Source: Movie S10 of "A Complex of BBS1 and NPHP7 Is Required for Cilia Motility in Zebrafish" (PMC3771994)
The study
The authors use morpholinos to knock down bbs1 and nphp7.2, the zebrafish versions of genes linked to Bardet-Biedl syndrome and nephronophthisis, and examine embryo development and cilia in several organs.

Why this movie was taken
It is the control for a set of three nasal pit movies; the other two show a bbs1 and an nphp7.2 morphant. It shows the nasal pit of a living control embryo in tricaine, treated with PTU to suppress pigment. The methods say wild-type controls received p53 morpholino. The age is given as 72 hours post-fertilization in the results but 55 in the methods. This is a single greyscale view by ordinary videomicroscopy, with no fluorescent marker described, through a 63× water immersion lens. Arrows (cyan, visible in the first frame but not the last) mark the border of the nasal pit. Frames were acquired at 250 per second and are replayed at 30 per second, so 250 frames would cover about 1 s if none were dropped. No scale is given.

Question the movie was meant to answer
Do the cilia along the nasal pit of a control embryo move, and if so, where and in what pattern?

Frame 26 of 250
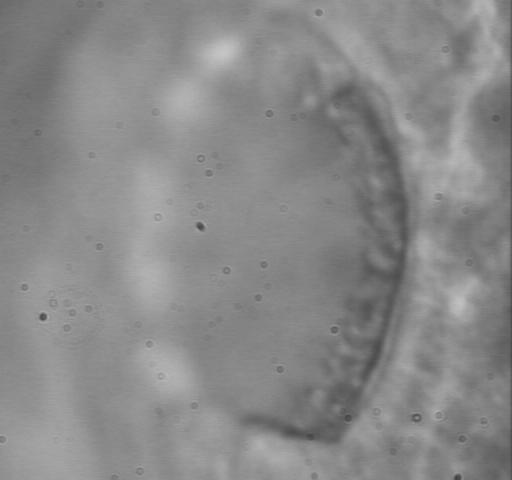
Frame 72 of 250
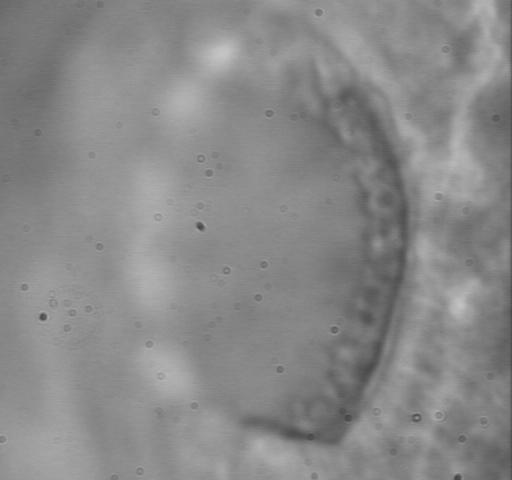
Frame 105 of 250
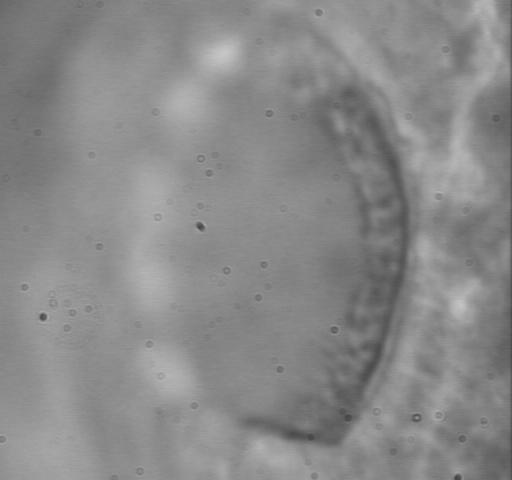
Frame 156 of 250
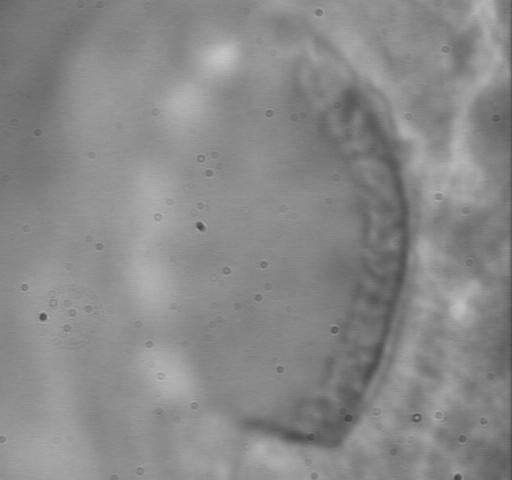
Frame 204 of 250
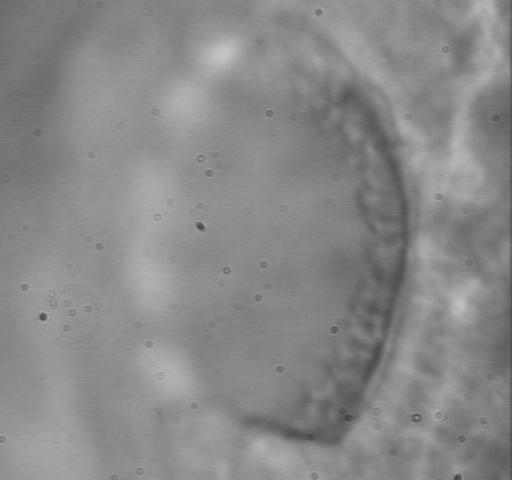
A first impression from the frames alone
Two neighbouring stretches of the nasal pit slip steadily in phase, each keeping its own rhythm. Seen: a blob-and-arch shape at mid-border recurs at frames 57, 93, 129 and 200 (and loosely 164), as expected for about 18 frames per beat. A bright spot in the lower third recurs at 13, 79, 114, 129, 143, 178 and 193, which fits about 16-16.5 frames. Both are present at 129. The lower spot comes about 4 frames after the projected mid-border state near 75 and about 7 frames before it near 200. That is roughly the drift expected from the two periods. Inference: these stretches are separate frequency domains without phase locking, despite sharing fluid. At this difference one would lap the other in roughly 0.7 s, if no frames were dropped. A single metachronal wave over the whole border would not do this. The notes inferred slip from average periods; the recurring landmarks show it directly. Known: patches of differing frequency were reported at 4 days (PMC9940908).

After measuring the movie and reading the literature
Nasal cilia beat in patches at different speeds
In one control zebrafish nasal pit filmed for about a second, cilia along the rim beat in patches with different rhythms that drift out of step, which later work on the same organ had already found by frequency and coherence mapping.

The limits come first. This is one control embryo filmed for about one second. Replication, longer recording and cell outlines are not available, and the two morphant nasal movies move too little to compare.

Within that movie, the rim cilia all beat, but not at one rhythm. I divided the border into nine stretches and counted cycles in each. Of eight adjacent pairs, five drift apart by more than any within-domain control on two related phase measures, one stays in step, and two are inconsistent. The clearest case lies just above mid-border: a pattern recurring about every 14.9 frames meets one recurring every 17.6 frames, and the change takes about 12 pixels. The size of that slip is uncertain, 2.4 cycles by one measure and 1.7 by the other. The second harmonic, which I hoped would confirm it, does not separate slip from control.

The first reader's landmarks are real. The mid-border frames fall at one phase of the mid-border cycle and the lower frames at one phase of the lower cycle. The lower spot starts 4-5 frames behind the mid-border shape and ends 9 ahead, a slip of 0.84-0.93 cycle. A rigid sway of about 8 pixels was removed and does not explain this. A single travelling wave with fixed delays would not do it.

The description needs three corrections. The slip is not steady: for four to five beats both places run at about 18 frames per beat, then the lower one quickens to about 16.3. So the lower patch does not keep its own fixed rhythm. The two places are not neighbours; about 150 pixels and other patches separate them. The early hold is one event, about two standard deviations from steady slip, so brief locking, wandering frequency and overlapping cilia all remain open.

What is seen is patches of different frequency slipping in phase. That each patch is one or a few cells, and why they differ, is inferred and untested.

The source paper gives no nasal frequency or phase in the passages and figures opened (Fig. S9; Fig. 7), and its legend calls the beating uniform. The biology is already in print. PMC9940908 mapped stable frequency patches in the zebrafish nose at four days, related them to single cells, and showed that regions of different frequency are not synchronized. Slip between such patches follows. Full-cycle slips between frequency groups are described in Volvox (PMC4528573). What remains is a slightly earlier age, a beat-by-beat view, and one unproven hold-then-slip episode.

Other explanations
1. Sway artefact. For: large rigid sway at 9.6 cycles. Against: the map survives registration and the sway is common to the whole field. 3%.

2. One metachronal wave with fixed delays. For: fronts run down the border in stretches. Against: fixed delays cannot accumulate 0.59-2.44 cycles in 5 of 8 pairs. 3%.

3. One noisy frequency wandering over one second. For: the lower patch wanders; short record. Against: the C/D boundary is sharp and present in both halves (14.2-14.3 vs 16.8, then 14.4-14.7 vs 16.1-16.3), and differs in recurrence without band-pass (14.9 vs 17.6). 8% for the whole border, about 30% for the mid/lower pair alone.

4. Overlapping layers of cilia in the transmission view. For: the dominant mode carries only 53-77% of power; arc 250-282 shows a false half-cycle jump at near-zero amplitude; mode and incremental counts disagree in C (15.11 vs 14.58). Against: D, E, C, F 250-262 agree across depth bands in the fundamental. About 30% as a contributor to slip sizes and the early hold.

5. Intermittent locking of the lower patch. For: first-third drift 0.09 against 0.31 expected. Against: one event; control thirds SD 0.105, 95th percentile 0.23, so about 2 SD. About 15%.

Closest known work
PMC9940908 (opened), nearest: zebrafish nose at 4 dpf in transmitted light. Frequency patches stable over time and related to single cells; coherence local, dropping at about 20 um; pixels at different frequencies not synchronized. Same organ, view and conclusion. Differs: age (55 or 72 hpf here) and coherence rather than phase against time. Left as new: only a beat-by-beat slip trace and one unproven hold-then-slip episode.

PMC8393663 (opened): olfactory pit at 4 dpf described as more homogeneous, around 20 Hz; this movie is more patchy.

PMC4528573 (opened): Volvox; groups of flagella at different frequencies slip by full cycles. Same dynamics, different organism.

PMC3973360 (not opened; abstract): synchrony and slips of two Chlamydomonas flagella.

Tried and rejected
Second-harmonic phase as independent confirmation: rejected, since within-domain controls reach 1.15 cycles. Whole-patch slip for arc 250-282 (3.06 cycles): rejected for a half-cycle jump at near-zero amplitude; sub-patch 250-262 gives 1.91 (mode) or 1.24 (incremental). Pairs F-G and G-H: not counted, methods disagree. Phase locking against distance: 0.77 at 4 px, about 0.37 at 40 px, against 0.27 for band-limited noise, but it does not fall further, so the short record limits it. Unregistered data: sway dominated the weak zone at arc 200-212. A first run on the morphant movies failed for memory and was repeated. Absolute hertz and micrometres not claimed: no time stamps, no scale.

